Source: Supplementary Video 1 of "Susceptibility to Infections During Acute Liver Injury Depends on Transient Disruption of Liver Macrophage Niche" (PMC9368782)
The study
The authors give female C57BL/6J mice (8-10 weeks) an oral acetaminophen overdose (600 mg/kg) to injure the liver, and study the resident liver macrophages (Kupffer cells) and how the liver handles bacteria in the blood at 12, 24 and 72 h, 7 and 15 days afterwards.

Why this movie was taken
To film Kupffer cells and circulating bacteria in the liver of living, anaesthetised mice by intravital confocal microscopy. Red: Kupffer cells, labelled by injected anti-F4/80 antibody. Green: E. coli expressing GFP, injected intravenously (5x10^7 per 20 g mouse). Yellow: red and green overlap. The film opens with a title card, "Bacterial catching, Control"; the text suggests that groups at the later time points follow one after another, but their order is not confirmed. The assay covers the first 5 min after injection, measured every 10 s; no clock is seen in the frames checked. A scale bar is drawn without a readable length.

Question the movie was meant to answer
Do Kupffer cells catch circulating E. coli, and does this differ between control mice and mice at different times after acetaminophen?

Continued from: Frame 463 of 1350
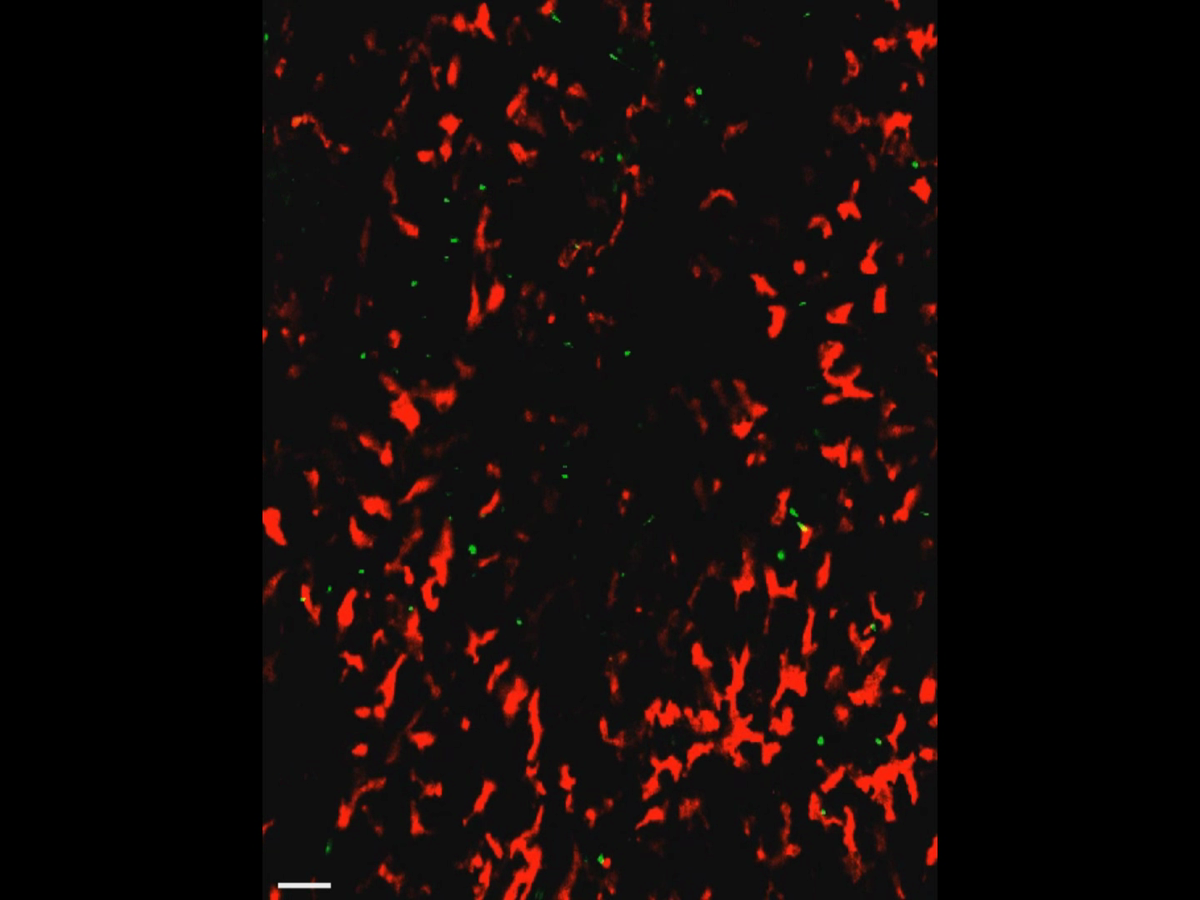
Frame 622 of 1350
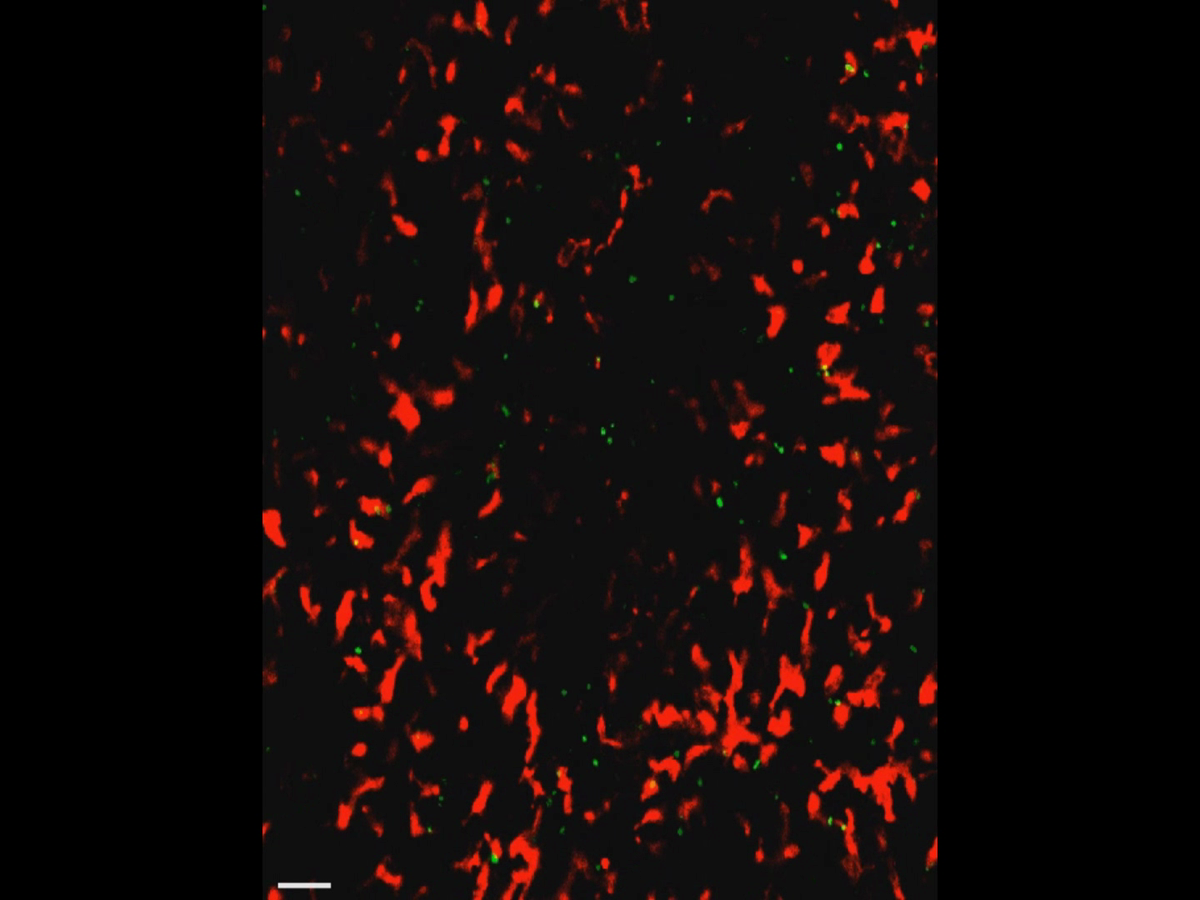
At 24 hours after acetaminophen, the Kupffer cells catch a few E. coli but let most go by. F4/80-positive cells keep their places and shapes while most bacteria around them change position early in the interval, so many are probably still circulating, with no clearance yet: the number in view rises rather than falls. A streak-like contact on one Kupffer cell at the start is soon gone, as are several overlaps on the large branched cells.

Some contacts do last: one on a cell near the upper edge, a small one at the base of the largest branched cell, and a later one on a tiny F4/80-positive profile in the sparse central area. Only about one Kupffer cell in twenty ends with a lasting bacterium, against one in five in the control. No cell becomes coated, so saturation is unlikely. As at 12 hours, this fits weak binding, through fewer receptors or less complement, though altered flow remains possible.

More bacteria come to rest between the macrophages than on them: later in the interval about half of the unattached ones hold from one image to the next, and some two dozen stay put for longer. They may be arrested on injured endothelium, in sluggish sinusoids or on out-of-focus macrophages. The GFP spot present before the others fades without moving, and a second bacterium then lodges right beside it and stays. That favours a real site of arrest, with the fading probably due to focus.

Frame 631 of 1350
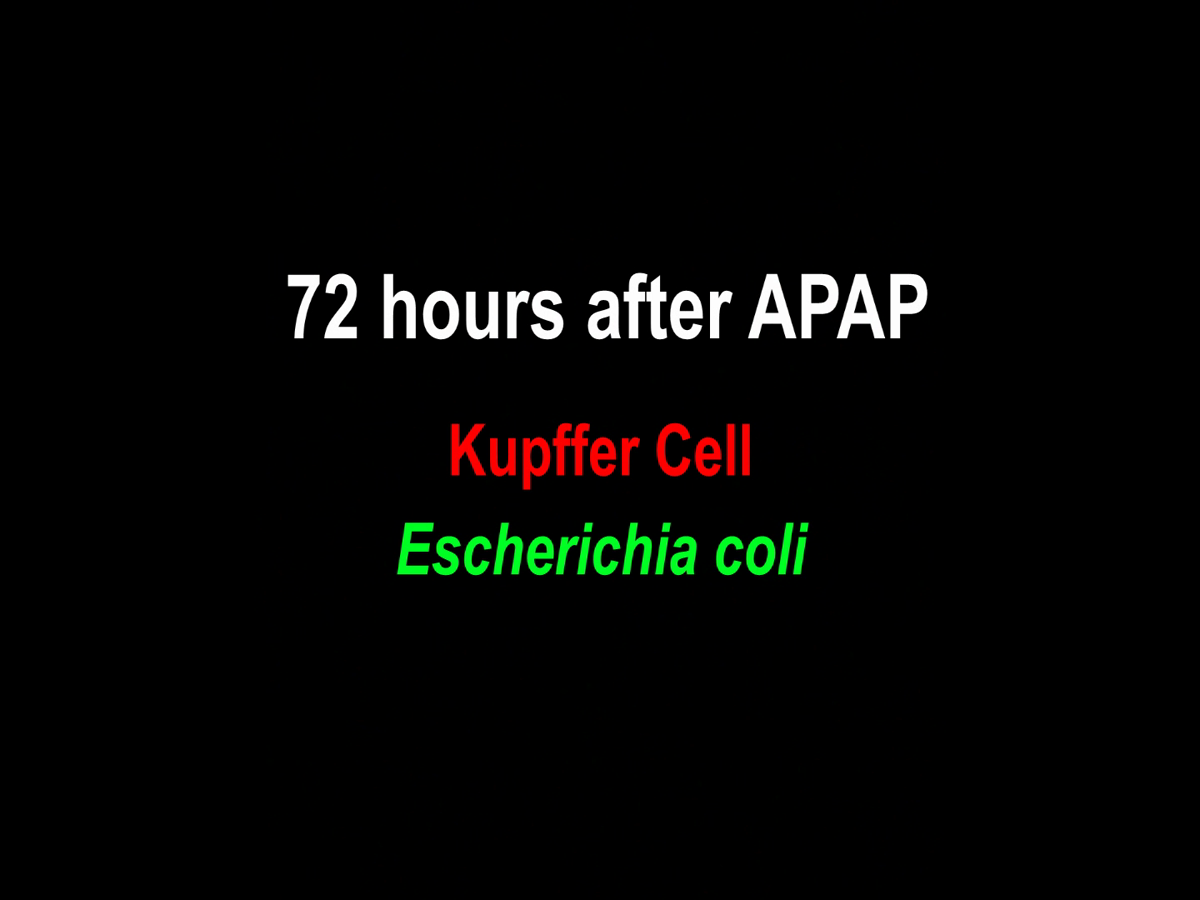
The 24-hour liver ends its sequence with most Kupffer cells still lightly loaded, while some E. coli hold their places between them. A trio in the sparse central area and several other bacteria without an F4/80-positive partner stay put over these last moments, as do the contacts near the upper edge and on the tiny central profile; a few others come and go. As at 12 hours, the arrested ones may be on injured endothelium, in sluggish sinusoids or on out-of-focus macrophages. Both signals then dim in the edited fade.

The next liver is 72 hours past acetaminophen, with no tissue visible yet. In other studies, inflammation is resolving by then, Kupffer cell numbers have recovered and monocyte-derived macrophages enlarge the total pool (PMC7880414). F4/80 cannot separate these from resident Kupffer cells. Plentiful labelled cells that still catch little, as that study found at 72 hours, would suggest immature binding machinery, active suppression or persistently low complement; heavily loaded cells would suggest recovery.

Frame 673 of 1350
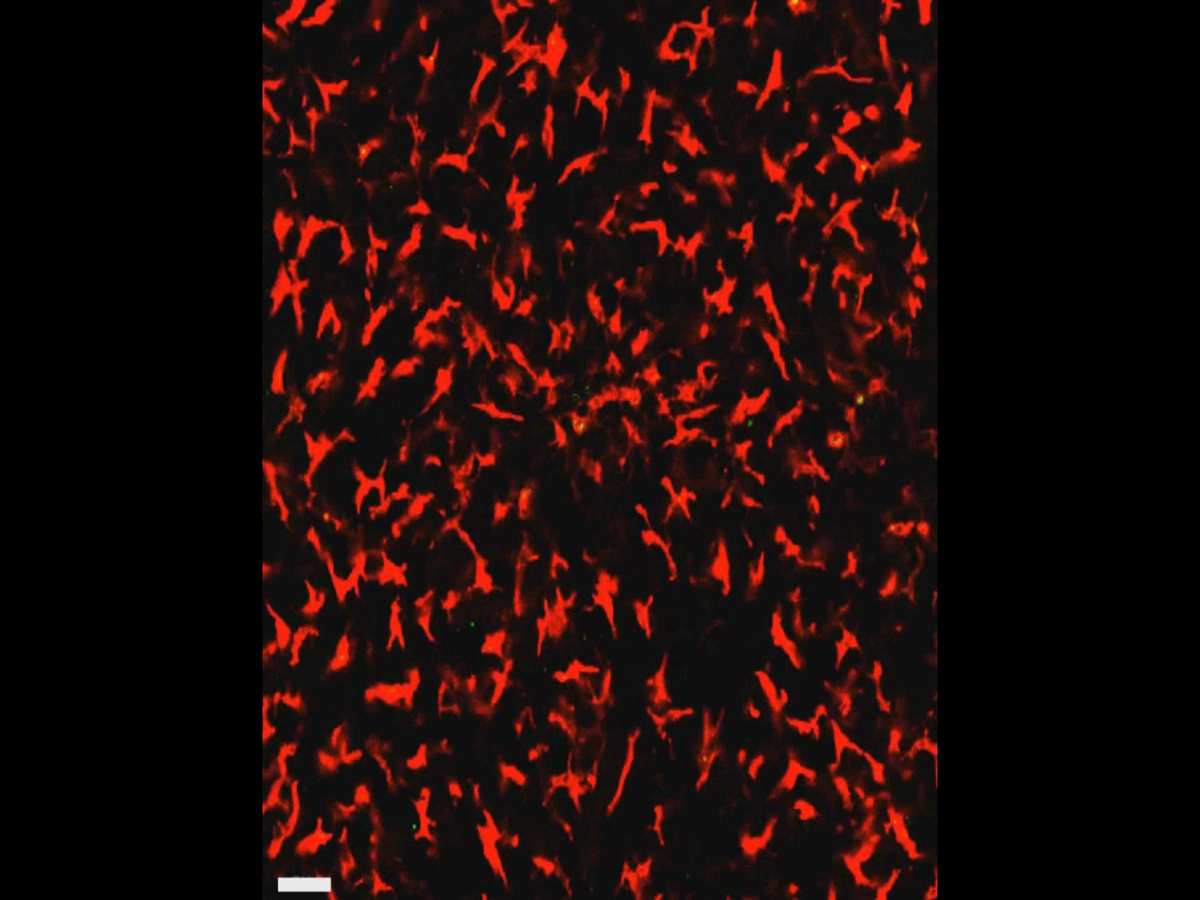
At 72 hours after acetaminophen, this liver has a dense population of F4/80-positive macrophages, and almost no E. coli have arrived yet. Branched and elongated cells fill nearly the whole tissue, leaving only small gaps, which fits a replenished or preserved population. F4/80 cannot tell surviving Kupffer cells from monocyte-derived ones. The cells' arrangement changes almost completely in one early image and then returns to what it was, so the tissue moved briefly, probably in depth; the macrophages did not rearrange.

Only a few separate faint green spots lie between cells, and most were there from the first image. Several macrophages, including one in the central area and some near the upper and side edges, carry small double-signal spots. Most of these are also present in the first image and reappear unchanged after the movement, while bacteria remain scarce. They are therefore probably autofluorescent, such as ingested debris, rather than prompt catches. They set the background, and recovery cannot be judged until the bacterial load builds.

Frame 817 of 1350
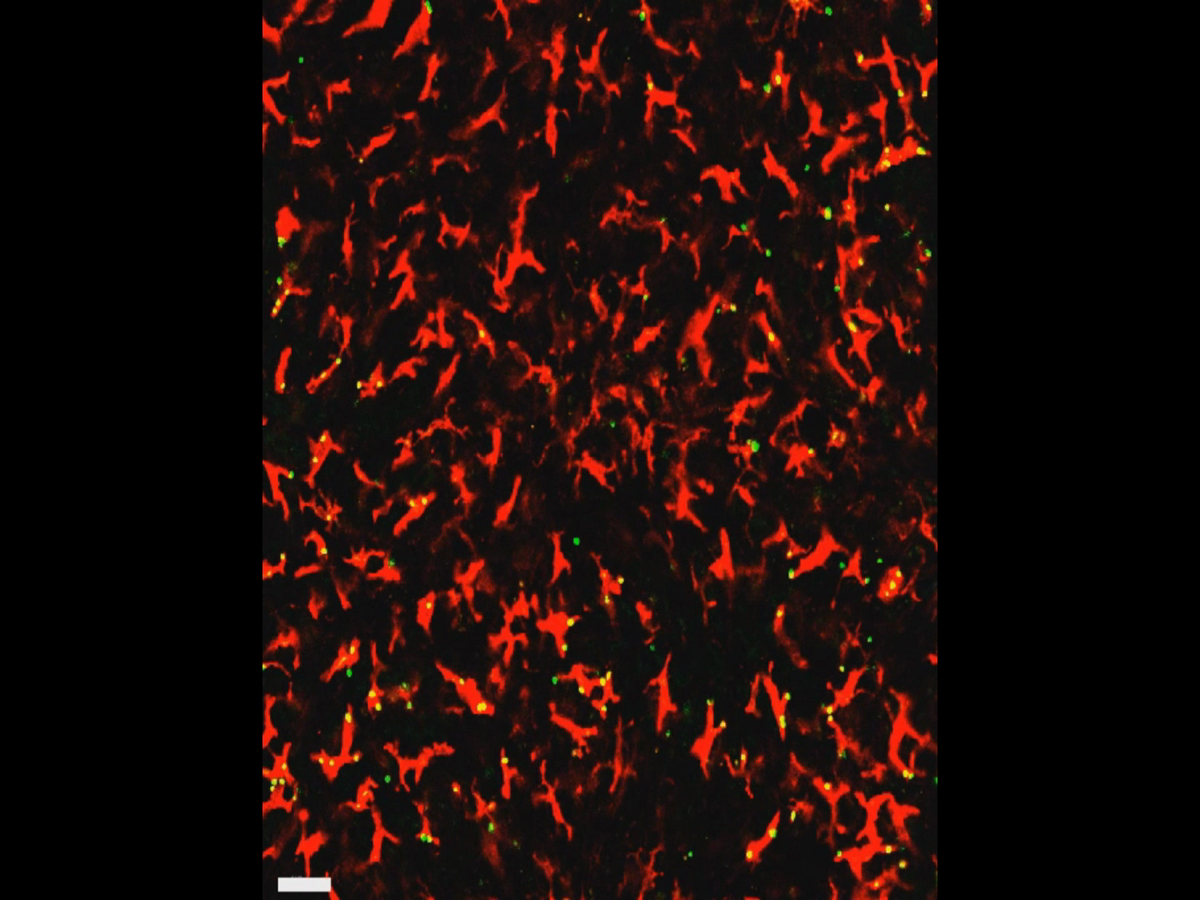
At 72 hours after acetaminophen, the macrophages are catching E. coli across much of this liver, far more clearly than at 12 or 24 hours. Bacteria settle on F4/80-positive bodies and processes soon after arriving. Many then stay put as others join them, so several cells in the lower tissue hold two or more. About a third of the macrophages end with a lasting bacterium, and roughly three quarters of visible bacteria lie on macrophages, which cover about a fifth of the tissue. Accumulation is fast at first, then slows, and free bacteria thin out in the lower gaps, as expected if capture is depleting the blood, though supply may also be falling.

The load is shared among many cells but is lighter in the central and part of the upper tissue, perhaps because of uneven delivery. Binding therefore seems largely restored in this field, probably through recovered receptors or complement, or through competent monocyte-derived cells; F4/80 cannot tell these apart. Another acetaminophen study found capture still reduced at 72 hours despite normal Kupffer cell numbers (PMC7880414), so recovery time may vary with the protocol or mouse.

One loaded macrophage loses F4/80 signal while its bacteria remain; neighbouring cell outlines change too, so focus drift is likelier than death.

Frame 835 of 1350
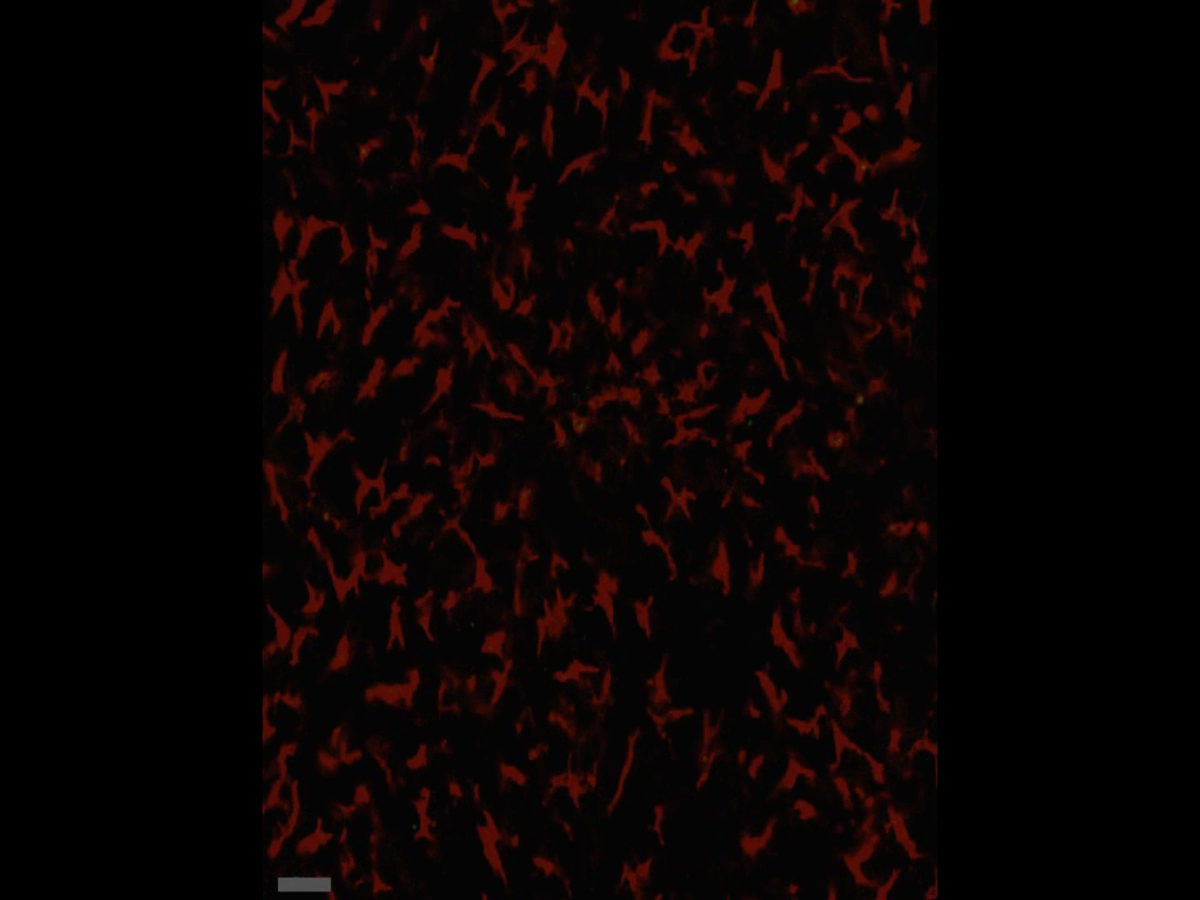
The 72-hour macrophages hold their E. coli up to the end of the usable sequence, and the sudden bacteria-poor view that follows is not clearance. Loaded cells keep their bacteria in place at first; then GFP spots vanish from nearly the whole tissue in one step, while the arrangement of F4/80-positive cells also switches. Killing, digestion or release could not be so synchronous. The new view is the opening of this same sequence shown again: the macrophages match those seen before the bacteria arrived, and the two arrangements that now follow each other, with blends between them, are the same two seen then. No clearance, migration or cell loss should be read from it. Both signals finally fade.

The faint, diffuse double signal on a few macrophages, including one in the central area, is therefore the state before the bacteria came. Those cells may carry autofluorescent debris, so such spots should not count as catches. The widespread accumulation seen before the switch still supports recovered binding.

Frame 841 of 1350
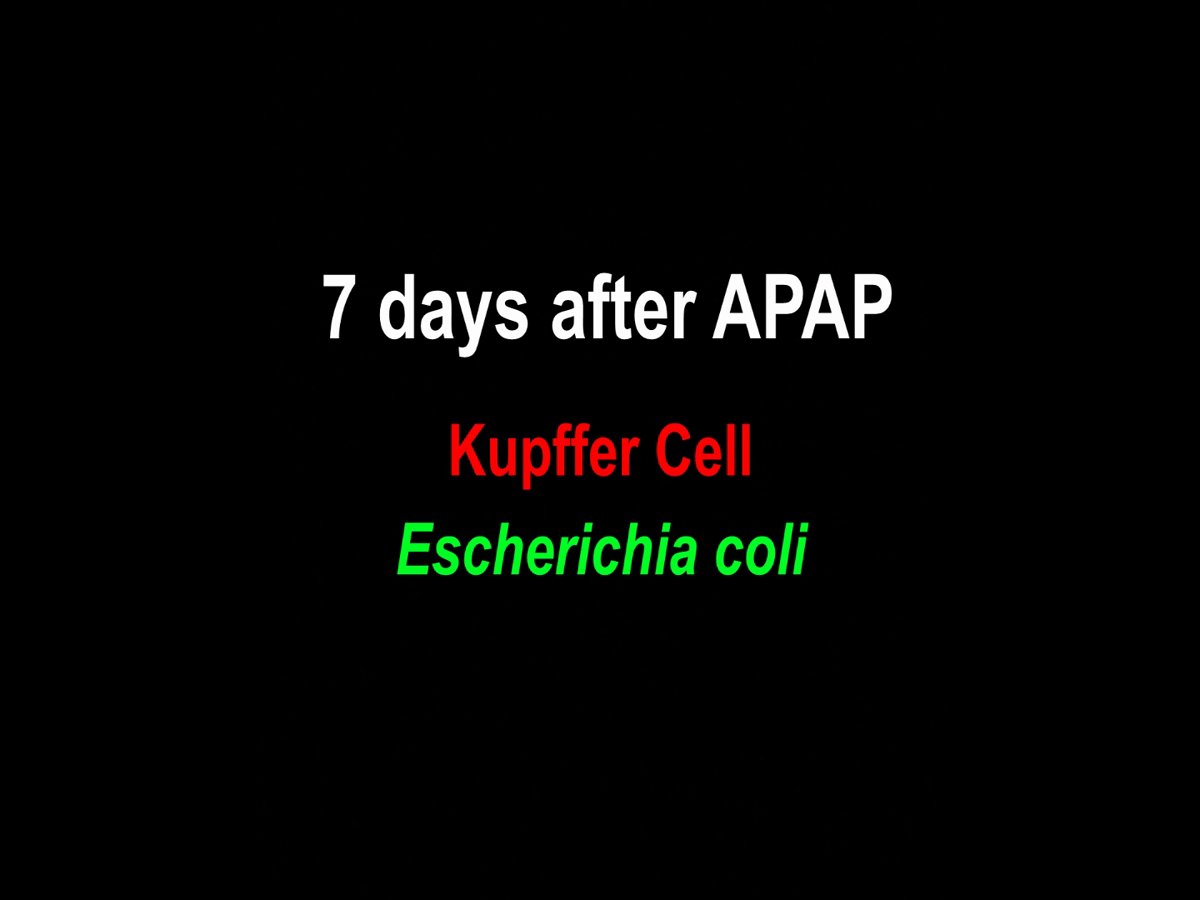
The 72-hour liver does nothing new here: what fades is the replayed view from before the bacteria arrived, and both signals dim together in the edit, so no F4/80 or bacterial signal is lost biologically.

The next liver is 7 days past acetaminophen, with no tissue visible yet. In other studies, dead centrilobular tissue has largely been cleared and replaced by then, sinusoids are mostly restored, and many infiltrating monocyte-derived macrophages have gone, with resident Kupffer cells refilling the niche largely by self-renewal. Regrown hepatocytes should also be making complement again, which would help macrophages bind bacteria.

If the recovered capture at 72 hours holds, E. coli should settle on many F4/80-positive cells and free bacteria should thin out. Dense macrophages that again let bacteria pass would instead suggest that cell number returns before binding ability, or that the 72-hour result reflected that particular mouse or field.

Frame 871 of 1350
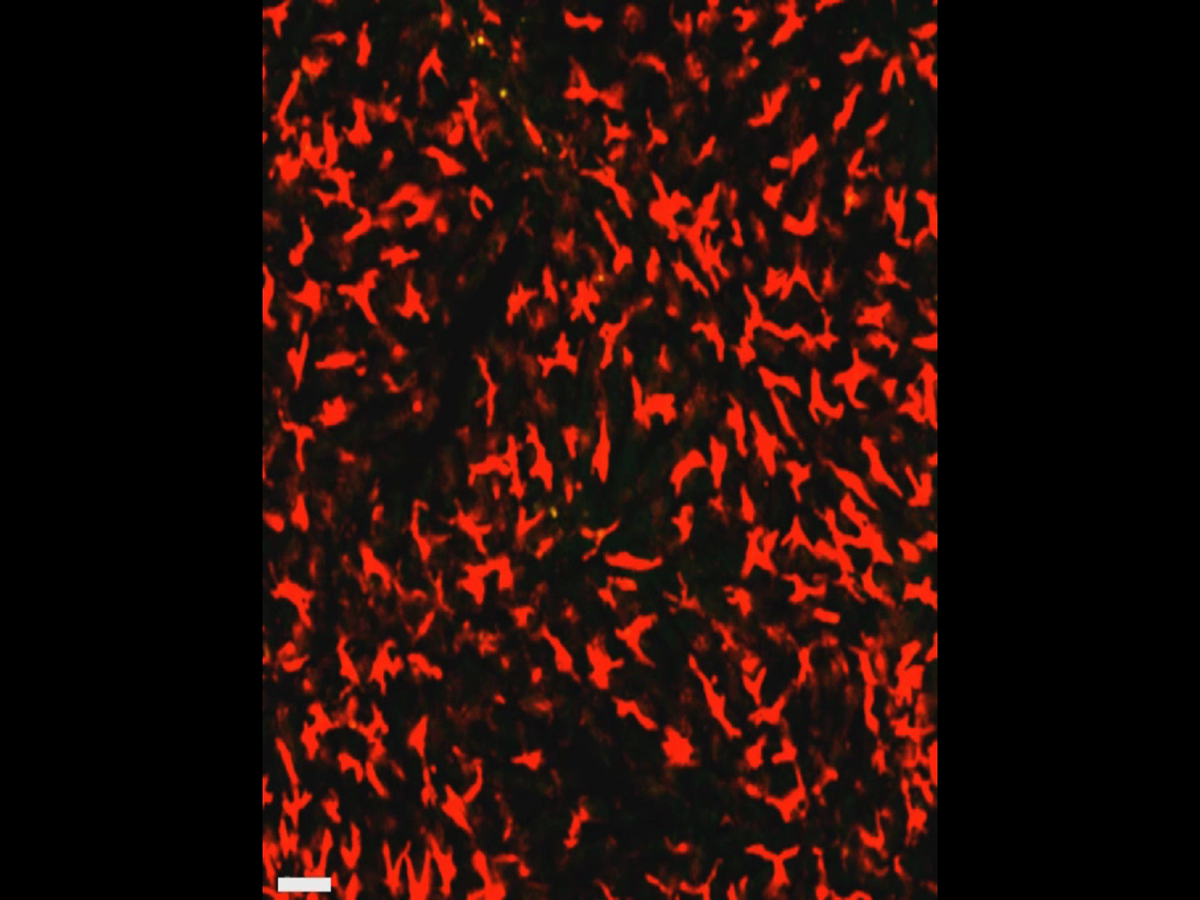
At 7 days after acetaminophen, this liver has a dense, evenly spread population of F4/80-positive macrophages, and essentially no free E. coli have reached them yet. Most cells are compact or branched, and many in the side regions run parallel, as expected for macrophages lying along orderly sinusoids. This fits a refilled Kupffer cell niche, though F4/80 cannot distinguish self-renewed residents from monocyte-derived cells that stayed.

A dark, elongated strip without labelled cells crosses the tissue beside the centre. It may be a larger venule, since Kupffer cells live in sinusoids, or a patch of unrepaired injury.

A few small double-signal spots lie near the upper edge and in the central tissue, among thin or faint F4/80-positive profiles. With no separate bacteria around, they are probably autofluorescent. In other injured livers, macrophages that clear dead hepatocytes keep pigment of this kind. They should serve as background, and only new GFP spots that settle should count as catches.

